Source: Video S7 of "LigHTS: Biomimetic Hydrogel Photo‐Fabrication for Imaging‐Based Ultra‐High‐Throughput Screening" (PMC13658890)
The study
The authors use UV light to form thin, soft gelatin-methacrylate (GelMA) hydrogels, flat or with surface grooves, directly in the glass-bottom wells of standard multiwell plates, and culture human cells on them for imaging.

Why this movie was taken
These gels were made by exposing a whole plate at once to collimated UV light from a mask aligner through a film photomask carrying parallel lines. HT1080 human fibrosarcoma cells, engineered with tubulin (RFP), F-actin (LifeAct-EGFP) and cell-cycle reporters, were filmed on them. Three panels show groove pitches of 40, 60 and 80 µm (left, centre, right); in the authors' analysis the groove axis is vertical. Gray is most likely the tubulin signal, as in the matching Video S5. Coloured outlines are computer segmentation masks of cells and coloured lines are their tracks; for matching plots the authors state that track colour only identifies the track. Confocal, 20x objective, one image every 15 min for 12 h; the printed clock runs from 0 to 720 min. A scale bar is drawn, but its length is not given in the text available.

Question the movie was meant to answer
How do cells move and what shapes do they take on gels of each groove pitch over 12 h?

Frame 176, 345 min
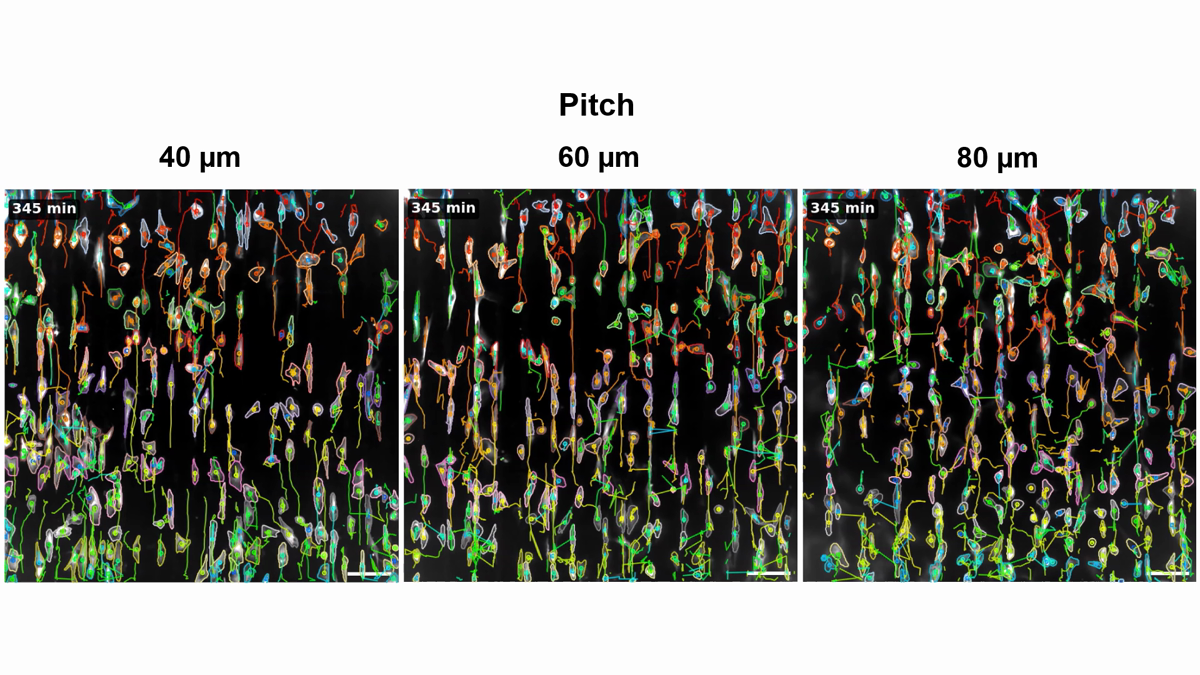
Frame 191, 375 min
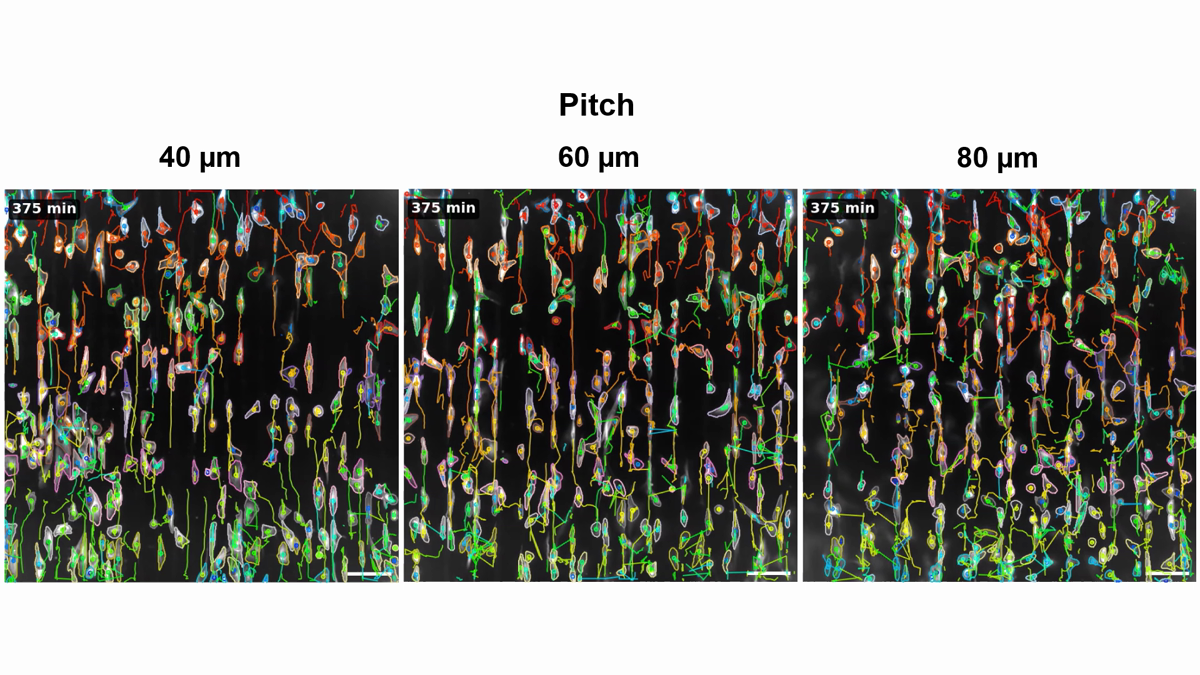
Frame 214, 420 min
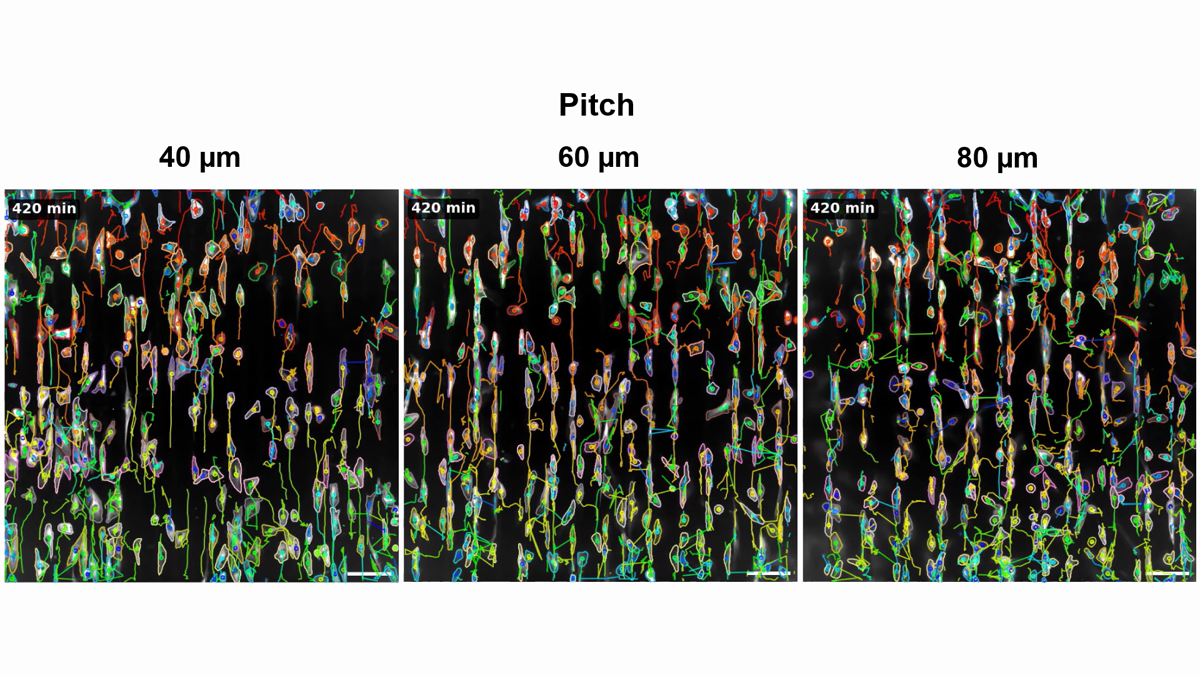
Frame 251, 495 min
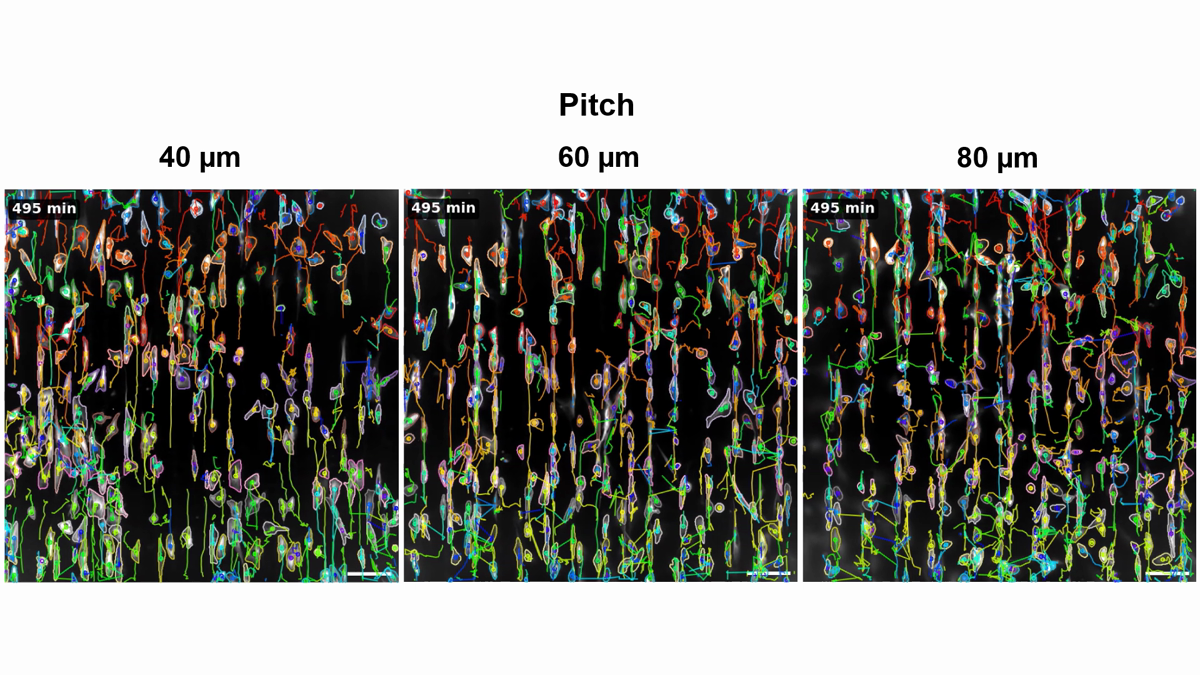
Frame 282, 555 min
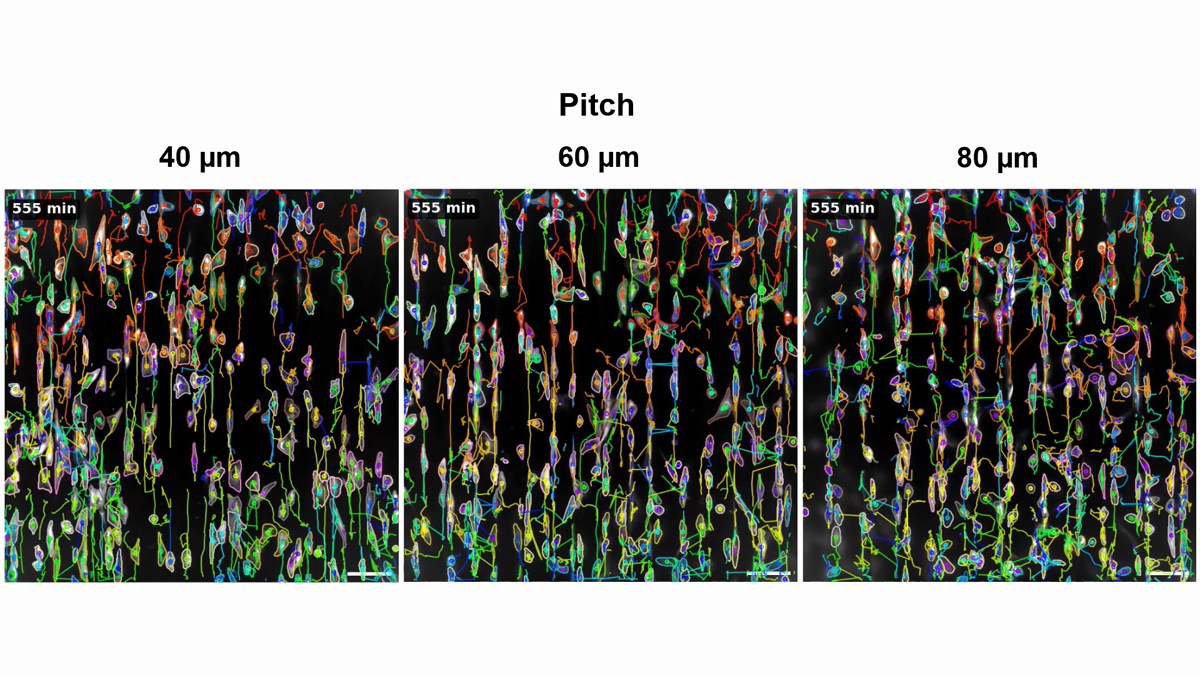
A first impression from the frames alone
A lane change in which the body crosses in about 75 min but the groove axis is regained only hours later. Seen: the cell moves about 60 µm sideways in small continuous steps between 300 and 375 min. It then stays broad, triangular and later spiky until 585 min, and becomes narrow and mostly axial at 600-615 min. Inference: moving across the relief and re-aligning to it are separate steps. After crossing, the cell seems to hold several features with competing fronts for over three hours until one axis wins. Simple contact guidance would predict quick realignment in the new lane. This is one cell among crowded neighbours, so its identity over the later hours is likely but not certain.

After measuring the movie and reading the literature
Sideways-moving cell takes hours to line up again
One cancer cell on a grooved gel slid sideways by about 60 µm in 75 minutes and became long and thin along the grooves only about 3.75 hours later, but roughly one in five rounded cells that never changed lane also stay unaligned that long, so nothing measured shows that the crossing caused the delay.

The tests that would settle cause cannot be run: adhesions, actin, nuclei and gel height are not shown, and too few cells cross a full groove to compare realignment times well.

What is seen holds up, in one cell. In the 40 µm panel a compact bright cell leaves a tight pair at about 300 min and slides left 54-63 µm, about one and a half pitches, by 375 min (scale). It becomes triangular, square and spiky. Its aspect ratio is 1.3-1.6 from 510 to 585 min and 2.2 at 600 min, 2.9 at 630 min, along the grooves. The tracker changes its identity twice, but the body is continuous by eye. Which of two touching cells it was before 285 min is unclear. Neighbours press on it until about 495 min, and it moves about 45 µm along the groove while still broad, more than compact cells usually do.

Does crossing delay realignment? Non-crossing compact cells are slow too: 55% unaligned after 60 min, 19% after 210 (n=563), against 69% and 23% of 24 compact cells at the end of a sideways move (p=0.65; p=0.34 with observed onset). So 225 min is slow but within the ordinary tail. Against this, when non-crossers are timed from a random compact moment they align faster (44% and 12%; p=0.12), and none of the crossers aligned within 30 min. A modest crossing effect is therefore not excluded, and most of the pooled crossers come from the 80 µm panel. Seven full-pitch crossers were found, all at 40 µm: five aligned within 0-60 min, two were lost. The multi-hour delay is thus not typical of crossers that could be followed.

Elsewhere, Video S8 has one loosely similar cell and Video S5 one compact cell that moved sideways and took 300 min, where 30% of 116 non-crossers are unaligned at 210 min.

The source paper reports field-averaged alignment. Supplementary Fig S9e, the only figure I could view, pools tracks with unremarked lateral excursions; main Figs 4 and 6 were read by caption only. The nearest paper opened, PMC7153896, reports depolarisation and repolarisation taking about 100 min in cancer cells on microlanes; endothelial cells on lines round up for hours (PMC9626447). What is left as new is one cell doing this after a lane change.

Verdict: a real event, most likely ordinary rounding and repolarisation prolonged by crowding; competing fronts are untested. Low interest.

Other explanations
Crossing causes a separate slow state, with competing fronts over several features: 0.15. For: the random-time comparison trend and absence of early alignment; body about 15 px (35 µm) wide with corners. Against: onset-matched curves do not differ, full-pitch crossers that were followed aligned within 60 min. Fronts, adhesions, actin and gel height are not visible: mechanism untested. 
Crowding alone kept the cell broad: 0.15. For: contact to about 495 min. Against: still broad for about 90 min more when isolated. 
Post-mitotic respreading: 0.04. For: compact and bright. Against: both partners followed separately from at least 240 min, no division seen; nuclei not shown. 
Identity swap after 300 min: 0.03.

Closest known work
Nearest: PMC7153896 (opened). MDA-MB-231 cells on flat adhesive microlanes become nearly round at lane ends and repolarise; average reversal about 100 min, stochastic. Same: depolarised pause, delayed repolarisation. Differs: printed stripes, no lane change. Left as new: only one HT1080 cell doing this after a sideways move on a soft groove. 
PMC9626447 (opened): 'tumbling-like' endothelial cells on line patterns round up for a few hours, then spread and migrate. No crossing. 
PMC3176770 (opened): Schwann cells on 30/60 µm grooves, turning and persistence; cells with more than one extension slower. No realignment time found. 
PMC2995739 (opened): fibroblasts on nanogrooves; both ends appear to compete, side protrusions carry adhesions. Nanoscale, no lane change. 
PMC10709656 (opened): fibroblast shape and motion versus groove dimensions; no crossing kinetics found.

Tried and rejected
Strict object filter for a crosser census: missed the target, not used as a negative. Looser linker finds it (x 206 to 191) but loses it at merger. By panel, crossers at 60 µm included 1 compact case (lag 270 min), and 80 µm supplied 15 of 24, so the pooled test is mostly 80 µm. Compact cells over 2 h barely move (median 1.9 px along, 2.1 px across at 40 µm), so this cell's 45 µm axial move while broad is larger than usual; this goes against calling it wholly typical. Searches on reconfigurable topography and HT1080 on grooves gave nothing relevant. Not possible here: raw data, adhesions, actin, gel surface, nuclei.

